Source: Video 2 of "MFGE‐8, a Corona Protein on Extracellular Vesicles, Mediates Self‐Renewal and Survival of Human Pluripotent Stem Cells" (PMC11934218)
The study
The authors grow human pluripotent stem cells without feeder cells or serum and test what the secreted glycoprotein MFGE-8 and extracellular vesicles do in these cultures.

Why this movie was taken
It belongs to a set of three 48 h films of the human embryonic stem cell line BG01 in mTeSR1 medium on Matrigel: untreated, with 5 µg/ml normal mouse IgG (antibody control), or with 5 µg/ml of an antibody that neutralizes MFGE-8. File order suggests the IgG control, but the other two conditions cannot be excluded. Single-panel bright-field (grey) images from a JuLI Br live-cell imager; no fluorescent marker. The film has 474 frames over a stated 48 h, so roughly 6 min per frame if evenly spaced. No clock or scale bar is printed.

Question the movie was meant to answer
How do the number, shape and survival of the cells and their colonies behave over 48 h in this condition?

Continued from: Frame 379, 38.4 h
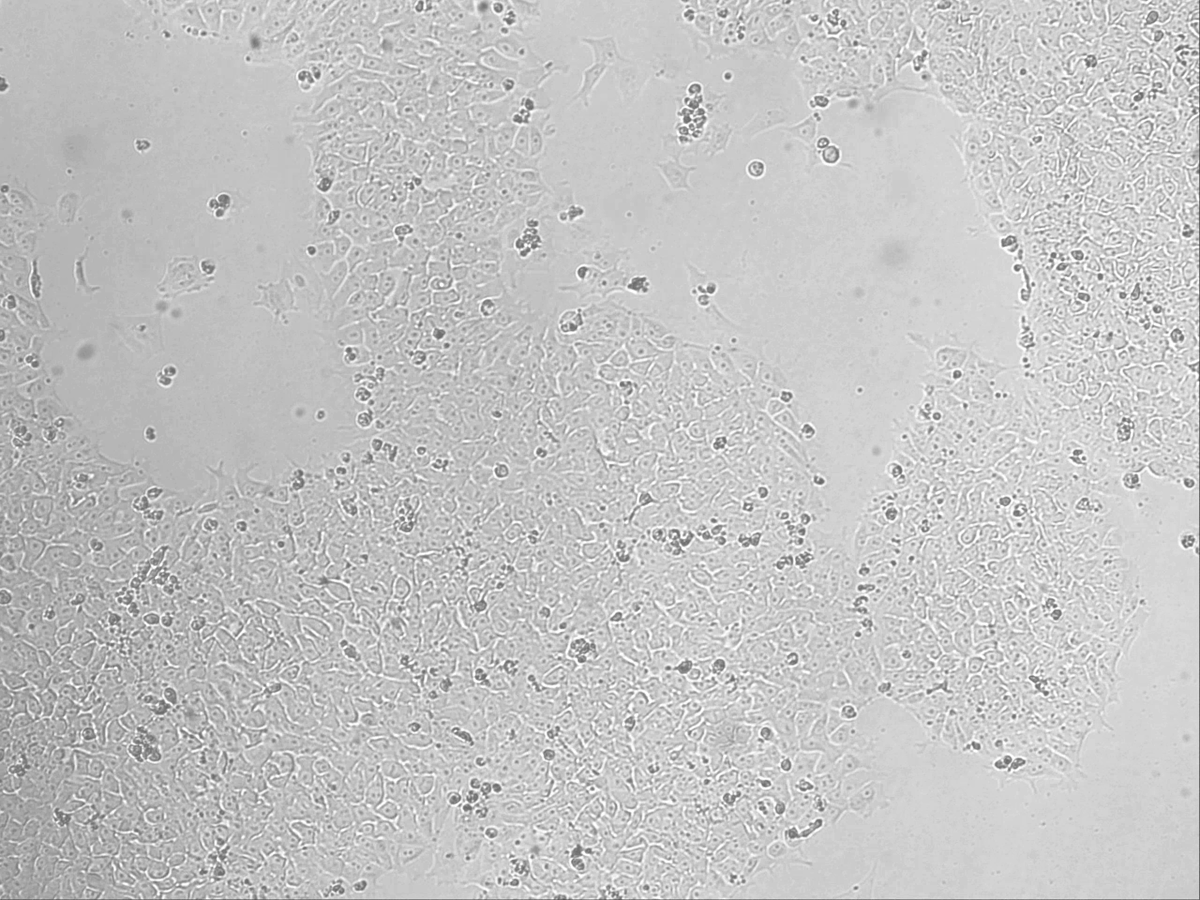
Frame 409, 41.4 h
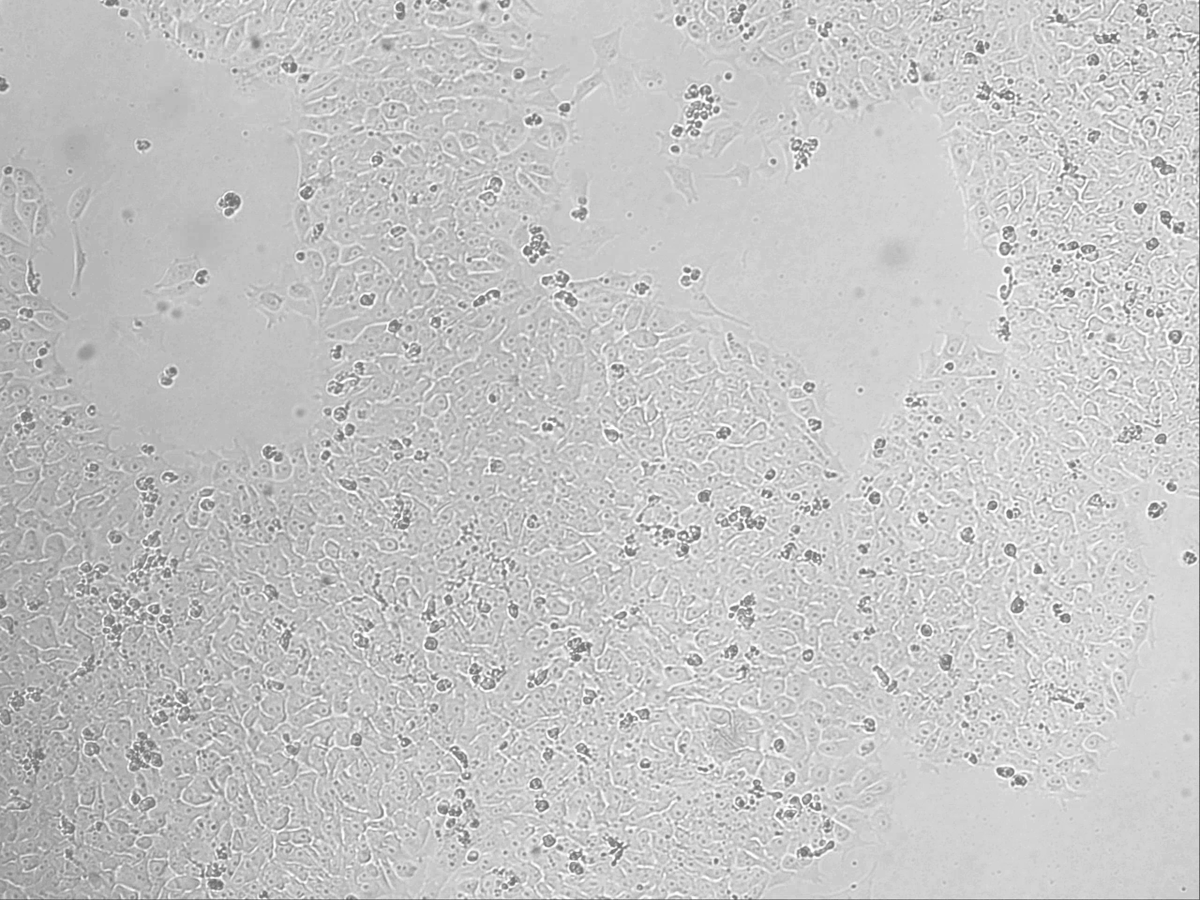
The living sheets keep closing gaps, and the two smooth, round cells below the top colony prove to be dividing. By 39.0 h one has become an elongated, constricted pair and the other is lobed. By 39.6 h the first is two flat cells side by side, and by 40.2 h two pale flat cells also lie where the second stood. This is mitotic rounding, cytokinesis and respreading. The second pair then collapses into a many-lobed cluster by 41.4 h, either reversible blebbing or death of the daughters; in other work normal hESC daughters often die after division (PMC4110749).

Between the bottom-centre and lower right-hand colonies, the bare wedge zips upward as its margins meet, while the right-hand colony draws in its long process. Stretched edge cells there suggest tension parallel to the margin. The left sheet advances into bare matrix, and the upper-left colony takes in its debris-bearing group.

Dark bodies become more numerous on the left sheet, but their source and clearance remain unclear. Farther left, the rounded cluster tightens without respreading, making its death more likely.

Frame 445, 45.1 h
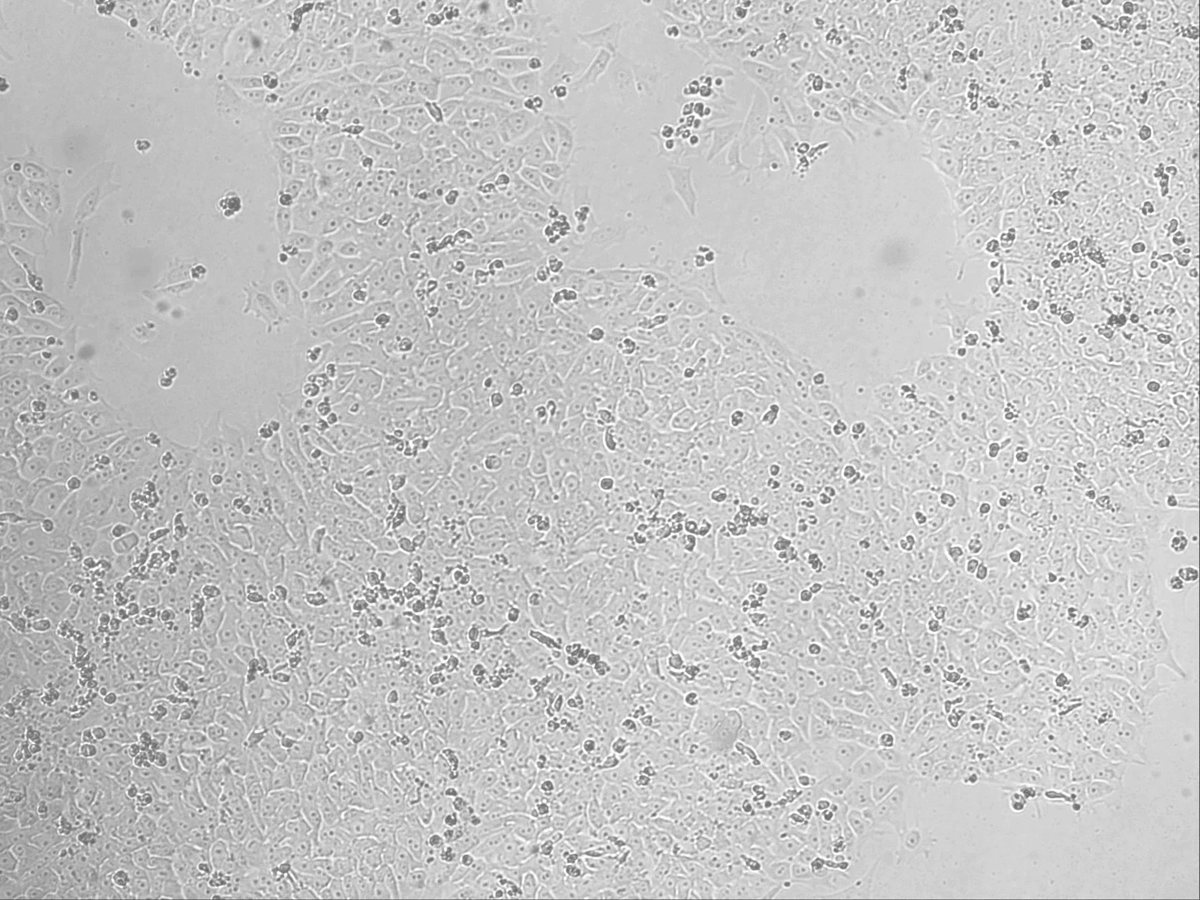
The joined sheets keep covering matrix while more dead-looking cells gather on the crowded older regions. The wedge between the bottom-centre and lower right-hand colonies zips upward, fastest at about 42 to 44 h, until its sharp apex becomes a shallow, curved bay. Protrusions and new E-cadherin contacts probably close the apex, and tension along the margin then smooths it. The left sheet's edge cells stretch toward bare matrix, as expected of leader cells pulling on integrins, and the upper-left colony widens.

Dark bodies increase across the left and bottom-centre sheets, forming rows by 43.8 h, and in the upper-right colony by 45.1 h. Such a rise within continuous sheets suggests local death or crowding-driven extrusion as well as transport; clearance is not keeping pace, yet the living layer stays intact.

Below the top colony, spread cells fan out around the two lobed clusters, but the collapsed cell does not clearly respread. The rounded cluster farther left stays unchanged, further favouring death.

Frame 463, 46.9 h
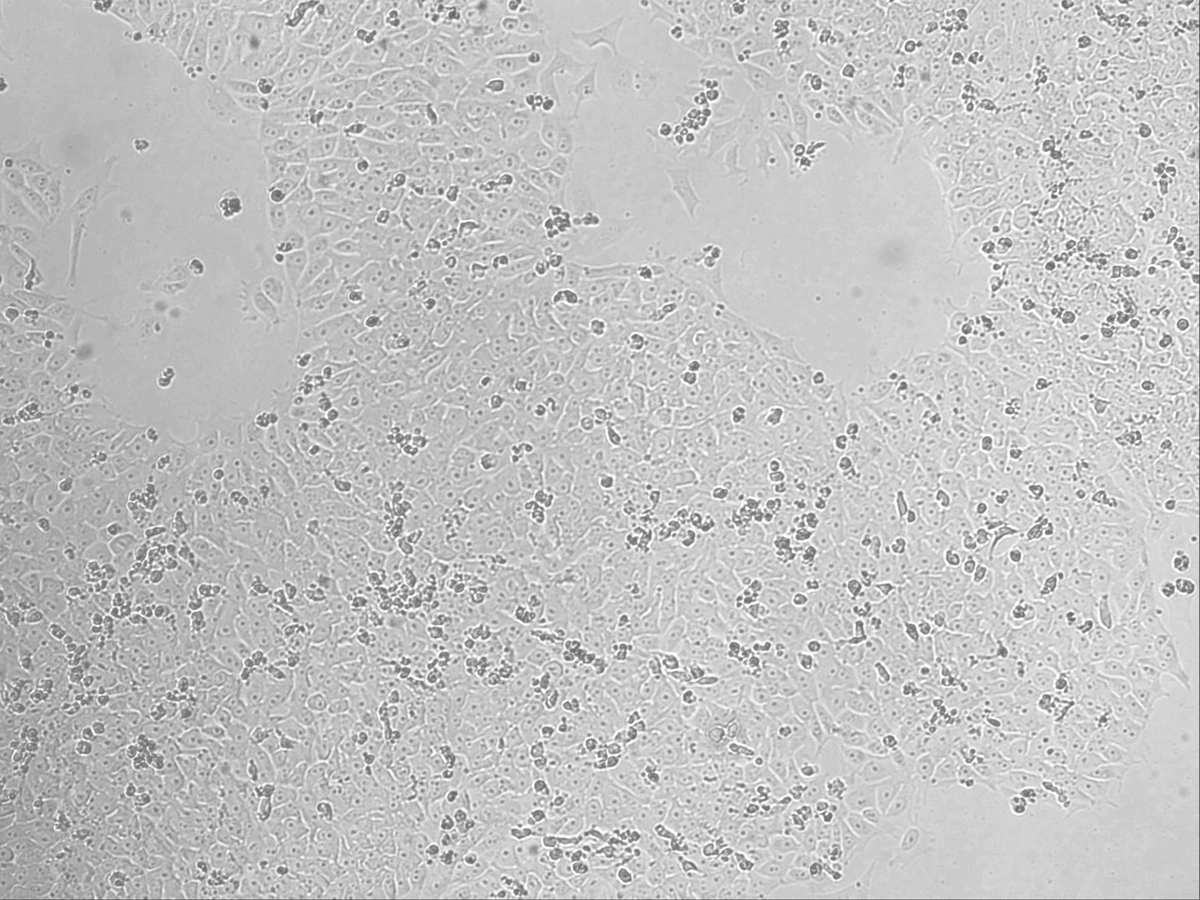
The crowded sheets are now showing local death more directly. In the lower right-hand colony, one cell among packed neighbours pulls away and stands out as a smooth, bright lens by 46.3 h, then collapses into a dark, creased remnant by 46.9 h. This fits apoptotic contraction and perhaps extrusion, with neighbours probably closing in as their actomyosin tightens, though recovery cannot be excluded so soon. Other dark, elongated, angular bodies appear in the same colony, and a row gathers in the bottom-centre sheet by about 46.3 h. Local death therefore probably contributes to the rise in dark bodies, alongside transport; nothing shows that the living cells engulf them.

The layer around these losses stays continuous, and flat edge cells still reach onto bare matrix, so death is not dismantling adhesion. The bay beside the upper-right colony barely narrows, suggesting closure has slowed now that its sharp apex is gone. The collapsed cells below the top colony and the rounded cluster farther left still do not respread, which further favours death.

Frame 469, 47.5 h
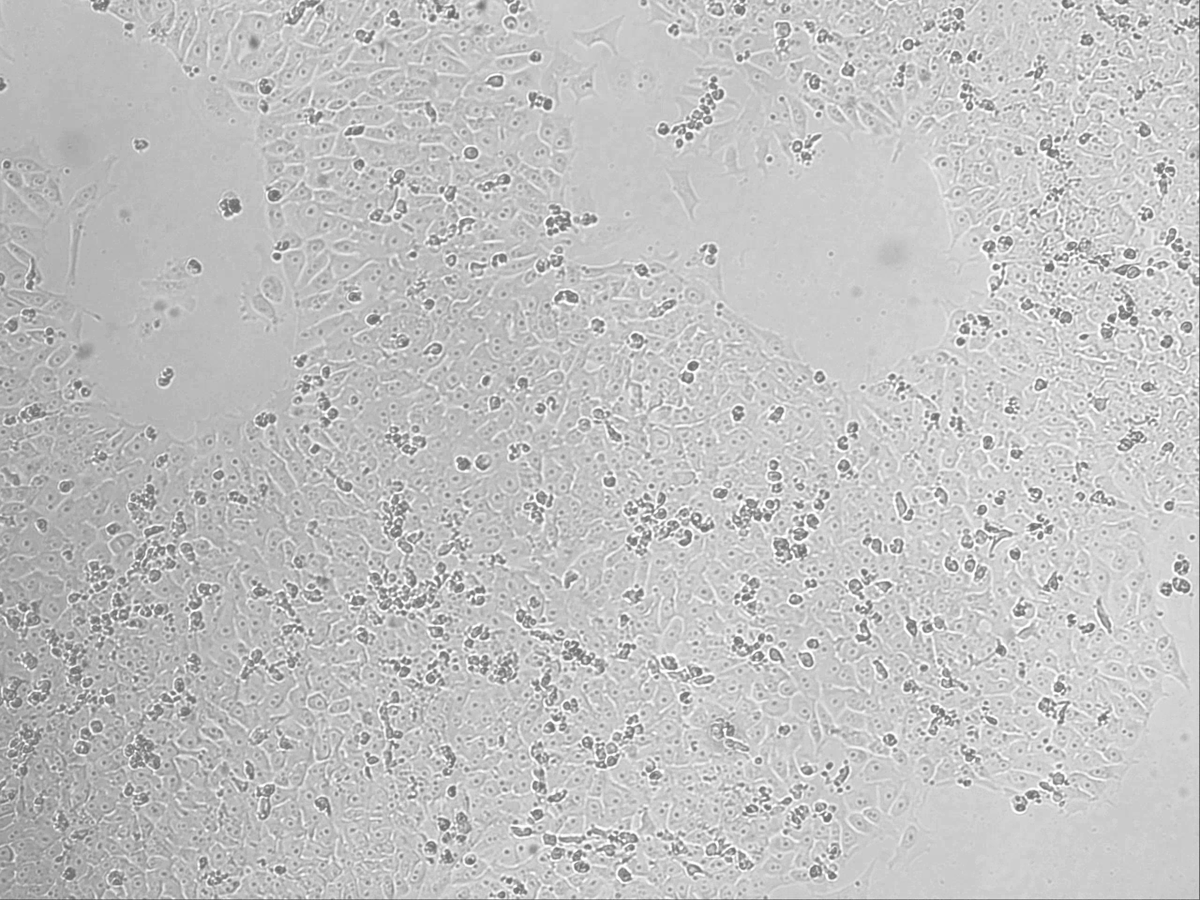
The crowded layer keeps losing individual cells while its junctions hold the sheet together. In the lower right-hand colony, the dark, creased remnant contracts into a shorter, angular body without respreading, and the smooth patch beside it narrows. This supports apoptosis, in which caspase-driven actomyosin contraction shrinks the cell, with neighbours closing in. Nearer that colony's outer margin, a spread, spindle-shaped cell narrows into a dark sliver, perhaps starting the same course, though reversible contraction remains possible.

In the bottom-centre sheet, a dark, lobed body now sits beside an older round one, close to where a spread cell had drawn into a raised, sharply outlined shape about half an hour before. That cell probably collapsed in place, so some late bodies arise locally and not only by transport. The film gives just one new view here, so the order of these changes cannot be resolved.

The bay margins scarcely move, as has been so since about 45 h, and the clusters below the top colony persist. The culture is thus a largely joined, living sheet covering about 83% of the field and burdened by uncleared debris. This film alone cannot attribute its growth or its death to IgG or to MFGE-8 blockade.

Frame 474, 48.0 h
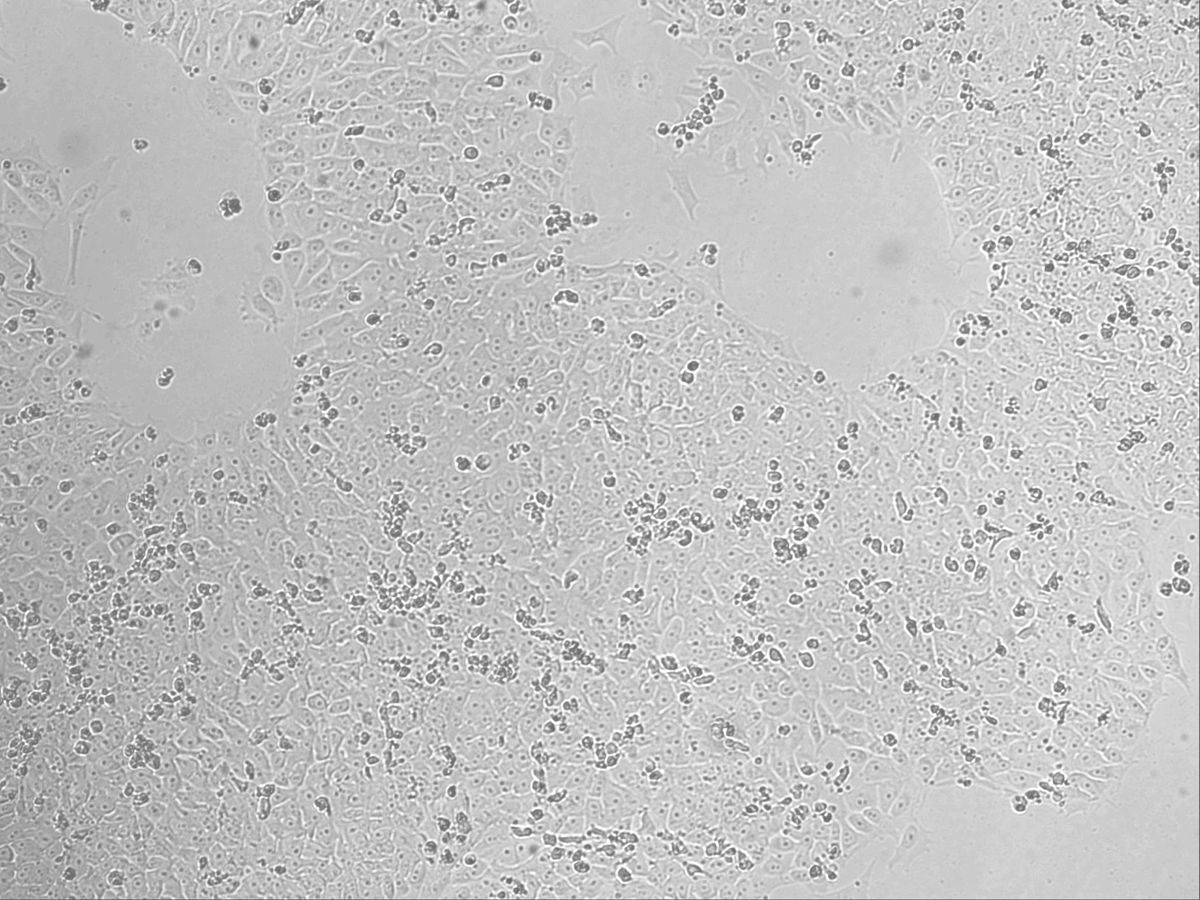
The cells show no change over this last half hour because no new view of them was taken: the same image is held to the end, as each image has been for about 0.6 h throughout the film. The stillness therefore does not mean arrested motility, and it says nothing about whether the shrunken cells would recover. The slow-down of the bay is a separate matter and looks real, because the bare area changed little over the last five distinct images after shrinking steadily before.

The last informative state is a broad, cohesive epithelium covering about 83% of the field, nearly four times the starting area, with a few bare gaps and much uncleared debris. Scattered islands became this sheet through crawling, fusion, spreading and probably much division, since single cells visibly divided and interiors stayed tightly packed while most of the area was gained. Some cells died, most evidently late. Engulfment was never shown, and this film alone cannot reveal what MFGE-8 contributes.

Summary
Human embryonic stem cells live as cohesive epithelial sheets. Edge cells pull on Matrigel, while junctions, probably E-cadherin-based, transmit actomyosin tension between neighbours. At 0 h, separate islands cover about 22% of the field. They crawl and change shape, then begin fusing at about 6–8 h. By 16.4 h larger sheets have formed, with smooth, inward-curving margins between anchored corners. The small island bridges the upper-left and bottom-centre colonies at about 25 h, and the lower right-hand colony joins its neighbours at about 36–38 h. Coverage climbs to about 45% at 22 h, 71% at 38 h and 83% at the end, slowing after about 45 h.

Isolated cells divide: one rounds and splits at 6.7–7.3 h, another at 18.3–18.9 h, and two more at about 38–40 h. They also bleb and respread, so a lobed outline alone did not mean death. Dark, lobed bodies travel with the sheets. Their share of the covered area falls by more than half until about 36 h, then doubles, as some cells in the layer shrink without respreading. Death and transport probably both contribute, yet the layer stays continuous. Each image is held for about 0.6 h, so no event is timed more finely, and the last half hour carries no new information.

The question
The movie answers this partly. Colony number falls through fusion rather than colony loss, and islands become a broad sheet. Cell number very probably rises: area triples by about 36 h while the sheet's fine texture stays unchanged, so flattening alone is an unlikely cause, although cells also enter from outside the field. Only later do cells look larger and flatter. Most of the population survives as attached sheet, while dead-looking bodies accumulate. Rates of division and death inside the sheets cannot be measured without markers. The two companion films differ strongly: one stays compact and becomes nearly confluent, while in the other cells enlarge early, the sheet breaks up from about 33 h, coverage falls to about 60%, and dark bodies become far denser. This film resembles the first more than the second. Because the files are not matched to conditions, none of this can yet be assigned to IgG or MFGE-8 blockade.

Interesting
1. Isolated cells recover from lobed rounding. One divided at about 18.9 h, its daughters blebbed for about 5 h, respread at 25–26 h, and blebbed and respread again by 33 h. Reversible myosin-driven blebbing is known in freshly plated hESCs (PMC6414319), and normal hESC daughters often die after division (PMC4110749). I am confident of the division and recovery, less so of the mechanism. Tracking single cells with a caspase-3/7 reporter, with and without a ROCK inhibitor, would test it.

2. Dark bodies cluster on seams and later across the interior, and clearance is not evident. Sheet flow may sweep corpses together, or crowding may cause local extrusion; at least two late bodies formed where spread cells had just contracted. I am confident of the accumulation, less so of the balance of sources. Annexin V, a caspase reporter and labelled membranes in confocal time-lapse would separate transport, death and engulfment; adding or blocking MFGE-8 would test its role.

3. Sheet cells look larger and flatter from about 38 h, just as dark bodies begin to rise, with clearer nuclei and nucleoli than the compact cells at 0 h. They may be spreading under tension or to cover for lost neighbours, or beginning to differentiate; focus may add to the impression. I am moderately sure of the shape change. Nuclear counts per area, OCT4/NANOG and lineage staining, and myosin inhibition would help decide.

